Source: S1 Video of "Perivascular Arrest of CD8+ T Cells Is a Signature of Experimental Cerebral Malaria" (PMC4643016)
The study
The authors infect mice with Plasmodium berghei strains that do or do not cause experimental cerebral malaria, and use two-photon microscopy through the thinned skull of living, anaesthetised mice to study parasites, T cells and blood vessels at the brain surface.

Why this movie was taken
It is part of the examination of parasitised red blood cells in brain vessels under natural blood flow. The mouse expresses DsRed from a chicken β-actin promoter; endothelial cells appear orange. It was infected with P. berghei ANKA expressing GFP, so parasitised red cells are green. Evans blue, injected intravenously, labels the blood (red). The caption places the vessel of interest, a capillary, just underneath the pia mater/glia limitans. A white circle added by the authors marks a green parasitised cell. Single panel; the printed clock (h:min:s) runs from 0 to about 31 min over 35 frames, on average just under 1 min apart. Scale bar 50 µm. The day of infection is not given for this movie.

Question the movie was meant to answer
How do parasitised red blood cells behave in relation to the vessel wall in the living brain under blood flow?

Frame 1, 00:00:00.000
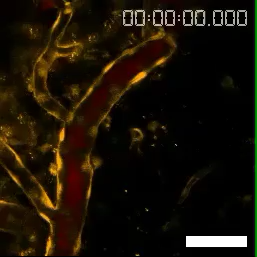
This is a branching vessel at the mouse brain surface, where endothelium separates flowing blood from the tissue beneath the pia. Endothelial cells express DsRed, so their thin bodies outline the walls and bulge where nuclei probably lie. Evans blue binds plasma albumin, which a healthy blood-brain barrier holds in the lumen. *P. berghei* lives inside red cells, so a GFP-positive cell is a parasitised one. In human cerebral malaria, *P. falciparum*-infected cells bind endothelium through PfEMP1. *P. berghei* has no PfEMP1, although its schizonts lodge in lung and fat through CD36 (PMC2947991), so the movie asks whether its host cells stick, roll, lodge or simply pass in the brain. In another recording from this study, parasitised cells carried by fast flow are drawn out into short streaks along the scan line, so a compact GFP spot here would mean a slow or held cell.

At the start, the trunk is open, about 25 µm wide, more like a venule than a capillary, and joined by narrower branches. Tracer fills its lumen with no obvious leak outside, although the signal is too dim to exclude a slight one. The branches carry little visible tracer, perhaps because of depth or filling. Rounded DsRed cells lie against both sides of the trunk wall; since the promoter is active in most nucleated cells, these could be leukocytes or perivascular cells. No GFP spot or streak is visible in the vessels yet, and one frame cannot show flow.

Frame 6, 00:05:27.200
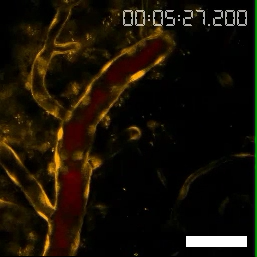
Leukocytes probably already line the endothelium of this venule-like trunk, slowed enough to be resolved against flowing blood. Rounded DsRed cells about 8-10 µm across sit inside the wall: one stays just below the upper junction throughout, while others nearby change position or disappear between scans, and by 5:27 another bulges inward from the opposite wall above the junction. A mid-trunk cell, faint at first and clear from about 4:46, brightens gradually in one place, in step with the walls of a narrow branch emerging beside the trunk. The focal plane is therefore moving and probably uncovers a cell that was already there, so new recruitment is not shown. These cells exclude Evans blue, so the tracer-filled channel narrows around them in this optical section while the endothelial walls keep their spacing.

This fits a mix of arrest and slow crawling or detachment, as selectin- and integrin-mediated adhesion produces in other inflamed venules; in mice with experimental cerebral malaria, leukocytes roll, crawl or hold firm along cortical postcapillary venules (PMC4256476). The scans are too sparse to track every cell. Cells outside the mid-trunk wall stay put and may be perivascular macrophages. No GFP-positive red cell is held here, and no tracer leak is evident.

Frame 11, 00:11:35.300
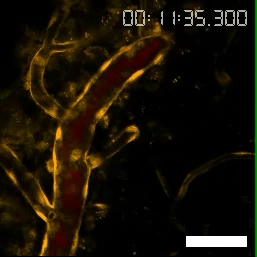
At least one leukocyte is probably firmly arrested rather than rolling: a rounded DsRed cell about 9 µm across holds its place in the mid-trunk for the whole six minutes. It looks suspended in the lumen, but more likely adheres to endothelium above or below this optical section. Integrin binding to endothelial ICAM-1 or VCAM-1 typically sustains such arrest in inflamed vessels. A second cell may be newly arrested just above the upper junction: it is bright at 10:13, where only a faint profile lay at 8:51, and is in the same place at 11:35. Focus changes more gradually than that, so this is a better candidate for a real arrival. Other neighbours at the opposite wall come and go.

The focal plane has shifted, bringing into view a narrow branch, about 9 µm between walls, that meets the trunk beside the mid-trunk cell. The supposed perivascular cell outside that wall therefore sits at the branch's mouth and may be partly blocking it, though flow there cannot be judged.

A small dark-centred ring also persists at the lower-left junction; it could be a tissue pillar or a held cell, but shows no parasite GFP. No tracer leak is evident.

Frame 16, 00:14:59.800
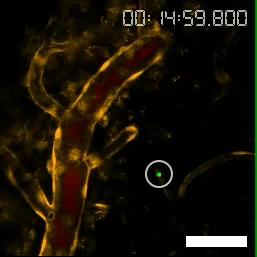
A parasitised red cell has now reached, or come into view in, a fine capillary beside the trunk: a compact GFP spot about 3.5 µm across, circled by the authors, sits within a segment whose walls were visible but empty at 13:38. GFP marks the parasite, so the host red cell is probably somewhat larger than the spot. In a capillary this narrow, a red cell must deform and touch endothelium nearly all round, so slowing could come from squeezing, a leukocyte or stalled flow ahead, or adhesion. Late-stage *P. berghei* cells have been seen to squeeze slowly through brain capillaries, presumably because they are stiffer (PMC3486917).

The spot is round, not drawn out along the scan line as infected cells in fast flow are in another recording from this study, so the cell is moving little within this scan. Lasting arrest is not yet shown, because the circle fades in while the clock stays at 14:59.8: this is one scan held on screen. The capillary also dips out of the optical section a few micrometres beyond the spot, so the cell could have crept in from just outside view.

The mid-trunk leukocyte has kept its place throughout, strengthening the case for firm adhesion, as have the cell above the upper junction and the cell at the branch mouth. No tracer leak is evident.

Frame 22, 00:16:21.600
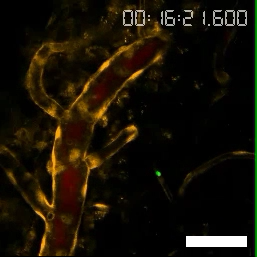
The parasitised red cell is probably now held in its fine capillary: its GFP spot lies within about 1 µm of where it was 82 seconds ago, after allowing for tissue drift. In mouse cortex, capillary flow averages about 1 mm/s (PMC10362155), so a freely carried cell would have left in a fraction of a second. Even late-stage *P. berghei* cells seen squeezing through brain capillaries elsewhere moved at about 1.2 µm/s (PMC3486917), which would carry this one roughly 100 µm. It is therefore stopped, or nearly so, rather than squeezing steadily through. A second infected cell stopping at the same place is possible but less likely. The spot's size and shape are unchanged within the resolution, so they do not show whether the host cell is deformed.

The capillary continues beyond the spot as a narrow, lined channel without visible tracer, so plasma flow past the cell cannot be judged. Wedging, stalled flow and endothelial adhesion remain open, and two scans cannot separate brief from lasting arrest.

In the trunk, the mid-lumen leukocyte, the cell above the upper junction and the cell at the branch mouth stay put. A dark-centred cell lower down looks sharper, probably because focus shifted slightly.

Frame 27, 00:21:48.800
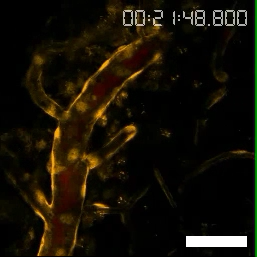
The parasitised red cell's hold on this spot was brief: by 17:43 its GFP is gone, and the visible part of the capillary stays empty through 21:48. The walls at the spot are as bright as before it arrived, so loss of focus there is a poor explanation. The cell stayed for at least 82 seconds and, if it was a single visit, at most about four minutes after the empty scan at 13:38.

How far it went is not shown. The capillary leaves the optical section only about 5-8 µm past the spot in one direction, so the cell may have been swept away or may have moved just a cell's length and stopped again out of view. Release on this timescale fits a cell wedged or stalled until pressure or flow recovered, or one held by weak, reversible adhesion; it argues against durable binding at this point on the wall. Rupture of the host cell could also remove the spot, but no GFP fragments are visible. The departure itself fell between scans.

By contrast, the mid-trunk leukocyte, one by the upper junction and the cell at the branch mouth remain in place, consistent with firmer adhesion. The ring at the lower-left junction fades as focus drifts, leaving its identity unresolved. No tracer leak is evident.

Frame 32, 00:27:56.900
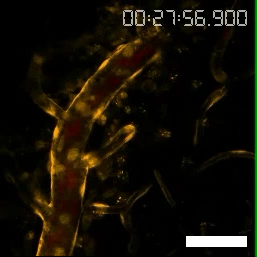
The trunk's leukocytes stay firmly adherent while the parasitised red cell shows no sign of returning. The mid-lumen leukocyte has kept its place for about 22 minutes and the one above the upper junction for nearly 18, far longer than rolling or momentary contact would allow; the dark-centred cell lower down and the one at the branch mouth also hold. A DsRed body only about 3-4 µm across lingers in the lumen beside the upper-junction cell. It could be an adherent platelet or part of a cell lying deeper. The mouth cell shifts its outline without moving off, so it may be reshaping in place. At the opposite wall, DsRed lies on both sides of the endothelium, but nothing advances across it, so transmigration is not shown.

At 27:56 an elongated profile, about 14 µm long, lies just inside the wall below the upper junction. It could be a flattened, crawling leukocyte or an endothelial nucleus newly in focus. Focus has drifted: fine capillaries beside the trunk sharpen while branches opposite fade. No GFP appears in these capillaries, so the infected cell has not stopped again anywhere in view, although most of their course lies outside this optical section. Changes in the patchy Evans blue signal may reflect that drift, and no leak is evident.

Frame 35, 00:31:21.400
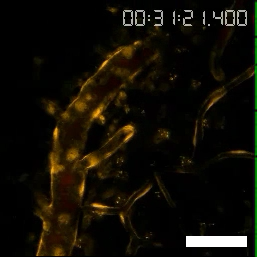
The trunk ends the recording with leukocytes still firmly adherent and no parasitised red cell lodged in view. The mid-lumen leukocyte has now held its place for about 26 minutes and the one above the upper junction for about 21, and the dark-centred cell lower down also stays. Exchange continues around them: at 29:59 a rounded profile appears inside the opposite wall, indistinct by 31:21, and another DsRed profile about 8 µm across lies inside the narrow branch beyond the mouth cell, in that scan only. The elongated profile below the upper junction is gone by 28:37. Brief contact or crawling could explain these; steady focus drift fits the single-scan profile less well.

That drift now shows endothelium lining both sides of the cell at the branch mouth, so this cell is probably inside the lumen, a leukocyte partly plugging the branch. The brief visitor beyond it suggests that cells still move within the branch. The fine capillaries resolve as a forked network without GFP-positive cells; the persistent speckles outside them are probably autofluorescent granules.

This movie therefore shows one parasitised cell held briefly at one spot, without durable sequestration there; one event cannot give a frequency or exclude weak adhesion. Evans blue dims steadily in the trunk, probably through drift and clearance, with no leak evident.

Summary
A venule-like trunk just beneath the pia drains or feeds narrower branches (flow direction was not resolved). DsRed endothelium outlines the walls and Evans blue marks plasma. Rounded DsRed cells, probably leukocytes, lie along the trunk wall from the start. One in the mid-trunk comes into focus gradually, is clear from about 4:46 and holds its place for about 26 minutes, until 31:21. A second, just above the upper junction, appears abruptly by 10:13 and then stays for 21 minutes, the best candidate for a new arrest. Others stay lower down and at a branch mouth, which fits integrin-type adhesion. Some neighbours come and go.

A GFP-positive parasitised red cell appears in a fine capillary beside the trunk at 14:59, where none was visible at 13:38. It is within about 1 µm of the same place at 16:21, gone by 17:43, and not seen again. A red cell in so narrow a vessel must touch the wall, so squeezing, stalled flow or weak adhesion could each explain the hold. Focus drifts throughout, so some cells were probably revealed rather than newly arrived. No tracer leak is evident, but the tracer is too dim to show even in that capillary, so a slight leak could be missed.

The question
The movie answers partly. One parasitised red cell was held at one spot in a capillary and then left it, so it shows transient arrest rather than durable sequestration at that spot. The key scans are 13:38 (absent), 14:59 and 16:21 (present in the same place), and 17:43 to 21:48 (absent with the capillary walls still in view). If it was a single visit, it lasted between 82 seconds and about four minutes. Moving less than about 1 µm in 82 seconds, it was far slower than the 1.2 µm/s reported for late-stage *P. berghei* cells squeezing through brain capillaries; that study found no adhesion to brain endothelium, only occasional trapping in blocked vessels (PMC3486917).

The movie cannot tell receptor-mediated adhesion from mechanical wedging or a local flow stall, because flow in that capillary was not measurable. The capillary leaves the optical section about 5-8 µm from the spot, so the cell may have moved only that far. Arrival and departure fell between scans, host-cell rupture is not excluded, and one event gives no frequency. In another recording from the study, fast-passing infected cells show as streaks along the scan lines; none is visible in this trunk, so few were caught passing through the section, or the display hides them.

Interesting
1. Leukocytes hold far longer than the parasitised cell. Immune cells, more than parasites, may therefore occupy these vessels, as reported in cortical venules of other mice with experimental cerebral malaria, where uninfected mice had virtually no arrested leukocytes (PMC4256476). I am fairly confident of the arrest, but less so of increasing numbers: the mid-trunk cell brightens in step with a branch coming into focus. Volumetric imaging with CD8, Ly6C and Ly6G labels, with or without LFA-1 or ICAM-1 blockade, would test this.

2. A rounded cell stays at a branch mouth and later appears enclosed by endothelium. It could plug the branch and slow perfusion upstream or downstream. Its intraluminal position is probable; obstruction is a guess, and a DsRed profile seen inside the branch beyond it at 29:59 only suggests that cells still move there. Line scans of red-cell velocity on both sides, with CD45 and perivascular-macrophage labels, would test it.

3. The parasitised cell stopped near what later looks like a capillary branch point (31:21). Junctions can trap stiff cells or have fluctuating flow. Confidence is low, from one event and shifting focus. Fast imaging of many infected and uninfected red cells, mapped against junctions and vessel diameter, would separate geometry from parasite-specific adhesion.

